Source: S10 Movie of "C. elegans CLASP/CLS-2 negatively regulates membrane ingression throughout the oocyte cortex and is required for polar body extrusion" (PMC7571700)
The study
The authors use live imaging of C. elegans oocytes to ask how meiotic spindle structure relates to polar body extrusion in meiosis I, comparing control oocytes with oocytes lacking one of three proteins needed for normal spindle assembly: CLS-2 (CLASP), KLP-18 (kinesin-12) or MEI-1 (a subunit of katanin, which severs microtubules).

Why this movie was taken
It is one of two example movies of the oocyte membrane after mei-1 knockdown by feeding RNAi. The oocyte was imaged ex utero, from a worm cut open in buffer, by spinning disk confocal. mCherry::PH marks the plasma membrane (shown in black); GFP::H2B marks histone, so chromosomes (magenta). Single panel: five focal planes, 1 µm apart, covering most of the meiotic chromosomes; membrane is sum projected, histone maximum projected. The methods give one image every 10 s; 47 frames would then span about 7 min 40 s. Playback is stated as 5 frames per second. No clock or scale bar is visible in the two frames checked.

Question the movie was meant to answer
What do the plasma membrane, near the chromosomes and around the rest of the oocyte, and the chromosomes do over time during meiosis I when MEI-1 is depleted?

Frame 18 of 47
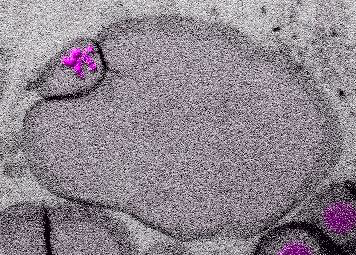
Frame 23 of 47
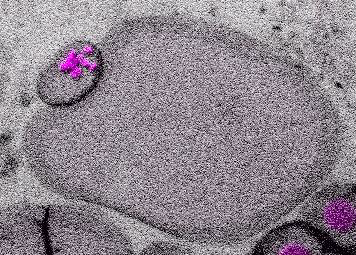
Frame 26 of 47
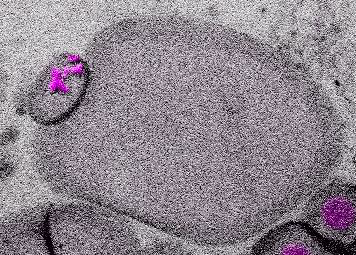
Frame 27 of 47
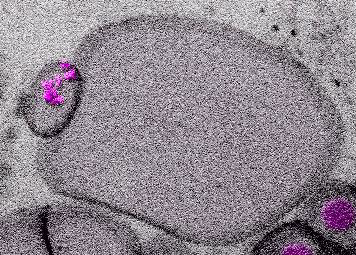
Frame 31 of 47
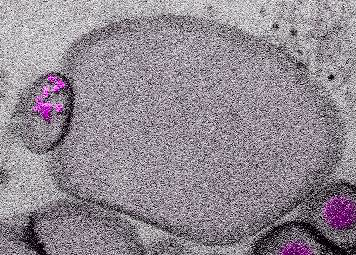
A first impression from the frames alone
Enclosure is metastable: apparently closed and rounded for about 3 min, then lost within about 20 s. Seen: the membrane around the visible chromosomes is continuous from about frame 18. The pocket becomes a smooth oval that shifts and tilts as a unit, then disappears within frames 36-39. Neighbouring nuclei change little through frame 37. Known: failed cytokinesis often regresses when the midbody or ring anchoring is defective. Inference: the long plateau and sudden collapse suggest a threshold event (link widening, loss of ring anchoring, or a cell-cycle switch that ends cortical contractility) rather than steady relaxation. According to the notes, a companion mei-1(RNAi) oocyte also closes briefly and regresses, so this may recur.

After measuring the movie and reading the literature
A closed-looking polar body reopens, already reported
In one worm egg lacking katanin, a large pocket that looks sealed around all the visible chromosomes lasts about three minutes and then opens back into the egg, as the authors already report; the apparent 20-second collapse is mixed with a change in which focal planes were shown, so its speed cannot be trusted.

Two limits come first. Whether the pocket ever sealed, and how fast it was lost, cannot be settled from these projections. What caused the loss is untested.

Oocytes divide very unequally, pinching off a small polar body. Without the microtubule-severing protein katanin, this oocyte makes an oversized pocket around all its visible chromosomes. The first reader proposed a 3 min closed state ended by a threshold event within 20 s.

The loss of enclosure is seen. The outline closes at frames 17-20 and stays closed to frame 36. Traced area fluctuates between about 2400 and 3100 px in frames 20-34 while the oval tilts by roughly 50 degrees. Later the chromosomes lie inside a smooth outline.

The speed is not secure. The reader took the neighbours as unchanged through frame 37, but one nucleus falls from 100 to 57 between frames 34 and 36, and neighbour regions correlate at only 0.48-0.77 across that step. A second jump comes at frames 39-40. The Methods say five planes were picked by hand at each time point. Both the shrinkage at 34-36 and the final vanishing are therefore mixed with a change of depth. Between them, frames 36-38 have mostly constant neighbours, and there the closed oval becomes a hook with a free end, then a stub. Some real opening over about 20 s is the best reading, though a pocket rolling in depth is not excluded.

The planes span about 4-5 um. The pocket is probably deeper (inference), so an opening above or below would be missed.

Closure then loss occurs in 2 of 2 mei-1 membrane movies, but the long plateau in only 1 of 2. In S9 the outline is closed for about 4 frames and the partition recedes over about 5, with a possible plane change of its own. In 2 of 2 myosin movies the signal falls gradually after ring constriction. This fits fading contractility, but S17 partly recovers, bleaching was not corrected, and no control was measured. Chromosomes spread at frames 26-28, well before the loss, but near a weak plane break.

The paper reports the finding: in 3 of 11 oocytes the furrows pinched together, regressed and released the chromosomes. Fig 3I appears to be this oocyte, and S6 Fig labels late failure. Asked how it is regulated, the authors pointed to centralspindlin. Only the interval is left unreported, and one depth-confounded oocyte cannot establish it. The full stacks the authors acquired could.

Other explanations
1) Plane-selection artefact, polar body persisting outside the planes: about 10%. For: shrinkage at 34-36 and vanishing at 38-40 coincide with plane jumps; histone signal halves (71 at frame 34, 34 at frame 36); the pocket was rotating, and could roll in depth while neighbours stay still. Against: hook with outer wall continuous with the oocyte outline at 37; chromosomes inside an intact outline at 44-47; planes were picked to follow the spindle; the authors, with 16-21 um stacks, classify late failure.
2) Timed threshold or cell-cycle switch: about 5-10%, untested. For: flat area then fast loss in 1 oocyte. Against: 0 of 1 in S9; gradual myosin fall in 2 of 2 NMY-2 movies, with the limits stated. No marker of ring anchoring, midbody or cell cycle here.
3) Fully sealed polar body that fuses back: about 10-15%. Cannot be separated from reopening of a residual link with these planes. The paper cites large unstable polar bodies that fuse with the oocyte after anillin loss.

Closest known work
PMC7571700 (source; opened): the same event, apparently in the same oocyte, counted as 3 of 11. All that is left as new is the closure-to-loss interval (about 160-190 s in 1 of 2 oocytes), and the caution about plane selection.
PMC10569601 (opened by keyword): klp-7, zyg-9 and cls-2 mutant rings often collapse into a single furrow that ultimately regresses with failed extrusion. Same kind of failure; other genes, and no long closed stage in the passages read.
PMC10156168 (opened by keyword): PLK-1 and BUB-1 in polar body extrusion; no regression kinetics in the passages returned.
Fabritius et al. 2011 (centralspindlin) and the anillin paper (ref 7): not opened; known only through the source paper and its review file. A title search did not find Fabritius.
PMC11288632 (abstract opening only, not opened): katanin and sperm contents, a different question.

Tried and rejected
Whole loss as a focus artefact: rejected only in part, because the hook forms in frames 36-38 with neighbours nearly stable. Membrane crossings per row as an opening test: too noisy to use, no clear answer. Automatic pocket tracing: usable for trend only; cuts the upper edge in several frames and misses the outer wall in frames 32-34. Global sharpness: noise dominated. Not run: plane-change measurement in S9, NMY-2 control movies, other membrane movies (S4-S6, S8); the five-movie limit was used. Literature searches covered only the openly licensed part and found no timed collapse.

